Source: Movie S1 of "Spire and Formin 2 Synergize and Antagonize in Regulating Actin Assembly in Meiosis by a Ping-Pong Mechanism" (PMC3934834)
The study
The authors use purified proteins, in bulk assays and by imaging single filaments, to ask how Formin 2, Spire and profilin act on actin assembly. The three proteins work together in the mammalian oocyte.

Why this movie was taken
It shows the formin construct without Spire. There are no cells. Actin (rabbit muscle, 10% labelled with Alexa488) is mixed with profilin (1 µM profilin-actin) and 20 nM FH1D-FH2, a chimera of the FH1 domain of mouse mDia1 and the FH2 domain of mouse Formin 2. Filaments are imaged by TIRF microscopy, which shows fluorescence close to the coverslip, in a flow chamber with methylcellulose. Single greyscale panel; bright signal is labelled actin. One frame every 10 s, 16 frames, so about 2.5 min. No clock or scale bar is visible in the frames seen; the time of the first frame after mixing is not given.

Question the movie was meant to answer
How do individual actin filaments appear and change in length over time with this formin construct and no Spire, and do they all behave alike?

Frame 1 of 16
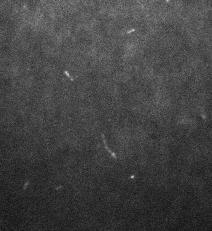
The system is a minimal actin assembly reaction: actin monomers bound to profilin, plus a formin chimera that is itself unlabelled. Profilin normally suppresses spontaneous nucleation and blocks addition at pointed ends, so growth occurs mainly at barbed ends. In other work, an FH2 dimer encircles the barbed end and stays on it as subunits add, while the flexible FH1 domain captures profilin-actin and delivers it to that end. FH2 can also help start filaments, often inefficiently when all the actin is profilin-bound. Without Spire, the movie tests what this formin does alone: how often filaments appear, how fast each elongates, and whether formin-bound and free barbed ends coexist as fast and slow populations.

Assembly has already begun, but filaments are sparse: fewer than ten labelled objects stand above the haze, which probably comes largely from unpolymerised labelled actin. Most are short rods or spots, while one filament is several times longer and gently bent, dim along most of its length with a brighter patch near one end. That longer filament may have started earlier or grown faster; one frame cannot separate these. The patch could be an overlap, a segment lying closer to the coverslip, or denser label. Formin occupancy and polarity must be inferred from growth to come.

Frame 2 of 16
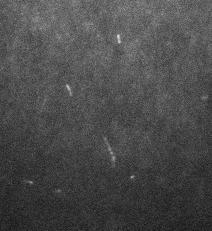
The filaments mainly move rather than visibly grow over these 10 s. The short bright ones drift and turn, one swinging from oblique to nearly upright, with little change in length, so they are not firmly anchored. Methylcellulose probably keeps them near the glass while they diffuse, and flow may contribute. One spot stays put and may be stuck to the surface.

The long filament straightens and may be slightly longer, but a single interval cannot separate elongation from more of it settling into the TIRF layer. Its brighter stretch remains toward the same end, which makes a chance overlap less likely and uneven labelling more plausible. In other formin assays, labelled actin is delivered less well by profilin and FH1, so formin-built segments look dim. The long, dim filament could therefore carry formin at its barbed end, though only its growth rate can test this. A very faint streak near the left-hand rod could be another filament, new or simply arriving at the surface.

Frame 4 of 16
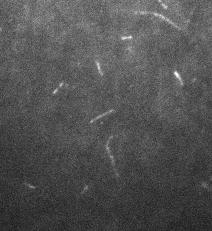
At least one filament is now elongating, while most of the new filaments probably reached the surface already formed. The long filament has lengthened by roughly two-fifths over 20 s, while the nearby bright rods turned but changed little. Its brighter stretch serves as a rough landmark: the dim segment beyond it has lengthened while the opposite arm has stayed about the same, suggesting that this is the barbed end and that the new actin carries less label. This fits formin-assisted growth, though bending and uneven contact with the TIRF layer blur the comparison.

Several filaments, including one longer than the tracked filament, appear within the last 10 s. Growing that long from a nucleus would require a far faster rate, so settling or flow is likelier, and this jump in number is not a nucleation rate. The spot I thought might be stuck has vanished, so it was probably only transiently held, although bleaching is possible.

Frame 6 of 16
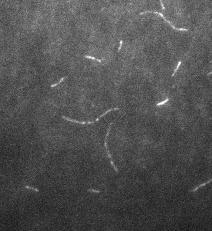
The contrast between filaments is sharpening: a few long, dim ones appear to extend while the short, bright ones hardly do. The central straight filament roughly doubles in visible length in the first 10 s, then adds much less in the next 10. Nearly all of the first gain is a new arm at one end. Monomer addition at a constant rate would not produce that burst, so the arm was built beforehand. A narrow dim gap now marks the place where the old end lay and stays there in both frames, as end-to-end annealing would leave. A sparsely labelled stretch in one filament whose other arm dropped into the TIRF layer remains possible. The upright filament below it gains perhaps 15%, a more believable size for elongation, though bending blurs it.

The bright rods turn and drift with changes near measurement error, as expected of slower-growing ends, probably free of formin. The upper long filament, by contrast, bends without clear net growth, so length and dimness alone do not identify a formin-bound end. Another very bright rod arrives already formed, again suggesting delivery from solution rather than nucleation.

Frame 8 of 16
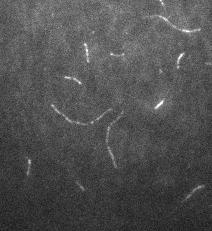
Elongation is now steady enough to separate two behaviours. The upright dim filament gains about a fifth of its length over 20 s and its curved neighbour nearly as much, each over both intervals. Repeated increments point to subunit addition rather than another pre-built arm settling into the TIRF layer. The upright filament's upper tip reaches toward the curved one, but its uneven label stays at roughly the same distance from that tip, while the stretch beyond the label at the lower end lengthens. The whole filament has therefore probably slid lengthwise through the methylcellulose, and the lower end remains the likelier barbed end.

The upper long filament only regains about the length it showed on arrival, so bending or uneven contact with the TIRF layer may explain its change.

Most short bright rods turn and bend but add only a small fraction of that length, and the brightest adds none detectable. Because elongation rate should not depend on filament length, this gap suggests different barbed ends: formin with FH1-delivered profilin-actin on the dim filaments, free ends on most rods. The brightest rod may instead be a bundle or a blocked filament. The number of filaments barely changes, giving no clear sign of nucleation here.

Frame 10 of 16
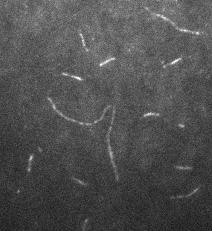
Two long, dim filaments keep elongating at a fairly steady pace, as expected of a formin that stays on the barbed end while FH1 feeds it profilin-actin. Over 20 s the upright filament gains about a fifth of its length and its curved neighbour about a seventh, both continuing through both intervals. Despite differing lengths, they add broadly similar absolute amounts, several times what most short rods add. On the upright filament the uneven label keeps its distance from the upper end while the lower end advances, again pointing to a lower barbed end. The upper long filament gains less than a tenth, not clearly in both intervals, so it does not yet belong with the fast pair. The rods gain little or nothing, consistent with formin-free ends.

The brightest rod has now dimmed, bends slightly and may be a little longer, so my suggestion of a bundle or blocked filament looks less likely; closer contact with the glass may explain its earlier brightness. The lower-right filament extends only ambiguously.

A rod arrives already as long as its neighbours, so it was probably built out of view. Several small spots appear too; they could be young filaments, but only sustained growth would show nucleation.

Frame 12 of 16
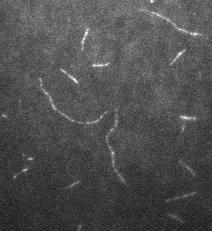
Two long, dim filaments are still elongating, so whatever speeds up their barbed ends persists, as expected of a processive formin. The curved filament gives the clearest evidence, gaining about a sixth of its length in two similar steps. Its extra reach lies at the end nearest the upper-left rods: the speckles along it keep their spacing from the opposite end and fall farther behind this one at each step, so this is probably its barbed end. The upright filament gains roughly a tenth, unevenly, and its speckles again place the growth at the lower end. The upper filament gains only about a twentieth; its faint tip probably moves in and out of the TIRF layer.

Most bright rods turn and change by only a few percent, so the two growth classes hold. The lower-right filament is dim yet shows no net gain, another warning that dimness alone does not identify formin.

One small spot beside a drifting rod at the right may have become a short, faint filament. It is a candidate young filament, though reorientation could also explain it. Another dim filament near the bottom appears already rod-length, so it probably formed out of view.

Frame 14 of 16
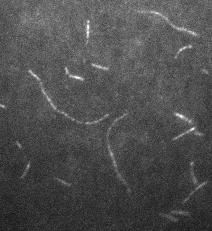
Two long filaments keep elongating rapidly, while most short rods change only by amounts near measurement error, so the two growth classes persist. The curved and upright filaments each gain roughly an eighth to a seventh of their length, with gains in both intervals, as continued formin occupancy would predict. The upper filament looks no longer and its bright landmarks keep their spacing from both ends, so it is arrested or growing too slowly to see, unless its faint tip has left the TIRF layer.

The curved filament's end near the rods is now relatively bright, although formin-built actin would be expected to look dim. Its speckles still recede from that end, so it remains the growing barbed end, and closer contact with the glass could explain the brightness.

The rod beside that end bends sharply at the dim gap it has carried since early in the movie, without changing total length. The gap is a flexible joint, perhaps two filaments annealed end to end or a sparsely labelled stretch, rather than a fresh break.

At the right, a full-length rod arrives within 10 s, so it was probably built elsewhere. The candidate young filament gains little, no more than a slow rod would, so it is neither confirmed nor ruled out.

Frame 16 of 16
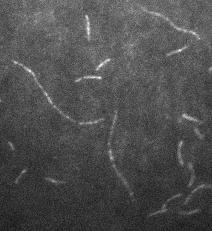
The reaction ends with the same split: two long filaments that have grown fast and many short, slowly changing rods. The curved filament lengthens by roughly a tenth over 20 s, more of it in the second 10 s. The average over both steps matches its earlier pace, and its speckles recede from the end near the rods in both, so growth probably continued while the tip moved in and out of the TIRF layer. The upright filament gains only a few percent and the upper one nothing clear. Their ends are faint, so this does not show that formin fell off.

Most short rods barely change, consistent with formin-free ends. The kinked rod opens out and still moves as one piece, so its joint is flexible but holds. The joint also shows which end grows: the segment on one side gains a little while the shorter one keeps its length, as slow addition at a free barbed end would produce. Another rod-length filament appears at the lower right within 10 s, probably delivered.

Across the movie, sustained fast growth is confined to a small minority. This suggests the construct alone rarely engages filament ends, but speeds growth once there. No nucleation event was clearly seen, though the small filament at the right is now longer than when it appeared as a spot and may be recently born. Formin occupancy remains inferred.

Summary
Profilin-actin polymerises mainly by adding subunits at barbed ends. In other formins, FH2 stays on that end while FH1 delivers profilin-actin and speeds growth. Assembly is under way at 0 s, with fewer than ten visible filaments and spots. By 30 s more have reached the imaged layer, several already long.

From 30 to 150 s, two long filaments separate from the rest. The upright one grows about 3.5-fold over the movie, at a fairly even average rate. The curved one gains roughly two-thirds between 70 and 150 s, after a jump at 30 to 40 s that left a lasting dim joint and may be end-to-end annealing. Each mostly grows at one end: label speckles recede from the curved filament's end near the rods, and from the upright one's lower end. The upper one, though long and dim, gains only about a sixth from 30 to 150 s, and nothing clear after about 100 s.

The short rods grow too, which the interval-by-interval view understates: those that can be followed longest roughly double by 150 s. The upright and curved filaments add length roughly six times faster. This suggests formin-bound ends alongside free ends, although the formin itself is unseen.

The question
Partly answered. Filaments do not behave alike: two elongate fast, while most grow slowly. The upper filament's net rate is close to the rods', so it counts as fast only if a faint growing tip was missed. Frames 4, 8, 12 and 16 show the split best, because the rods' small gains become clear only over longer gaps. With another formin, profilin-actin also gave fast dim and slow bright filaments, about four-fold apart (PMC10797183). Fast growth being rare suggests that this construct alone seldom engages ends, but accelerates those it holds. The companion movie with Spire ends with about five long filaments in view, which fits Spire helping engagement, but it is a single field.

How filaments appear is not resolved. Visible objects more than double from frame 1 to frame 16, but many arrive already rod-length, so delivery or settling probably dominates. A few small spots seen after 80 s lengthen slightly, at about the rods' pace, and may be recently born filaments; no nucleation event is clear. Without labelled formin or a formin-free control, the cause of fast growth remains inferred.

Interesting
1. The upright filament may have begun later than most rods. Extrapolating rates back puts its start about a minute before frame 1, but most rods about one and a half to three minutes before. The curved filament may be two joined pieces, so its start cannot be dated this way. Formin might capture existing ends or nucleate late. Low confidence, since rates may have changed; image from mixing with labelled formin.

2. Long filaments are often dimmer than rods. In other assays formin-bound filaments look dim because profilin binds cysteine-labelled actin less well (PMC10797183); the label position is not given here. Moderate to low confidence: slow filaments at lower right are also dim, where background is darker, and the slow upper filament is dim too. Vary the label position and fraction, and correct for illumination.

3. Uneven label acts as a built-in ruler. One rod carries a dim, flexible joint: the segment on one side stays constant while the other grows from about half its length to more than twice it, so slow growth is also one-ended. On the upright filament the same ruler shows that a reach of the upper tip at 50 to 70 s was lengthwise sliding through the methylcellulose, with growth still at the lower end. Moderate to high confidence for the rod and curved filament, moderate for the upright one, whose pattern is hard to match near 30 to 40 s; test with marked seeds, imaged faster.

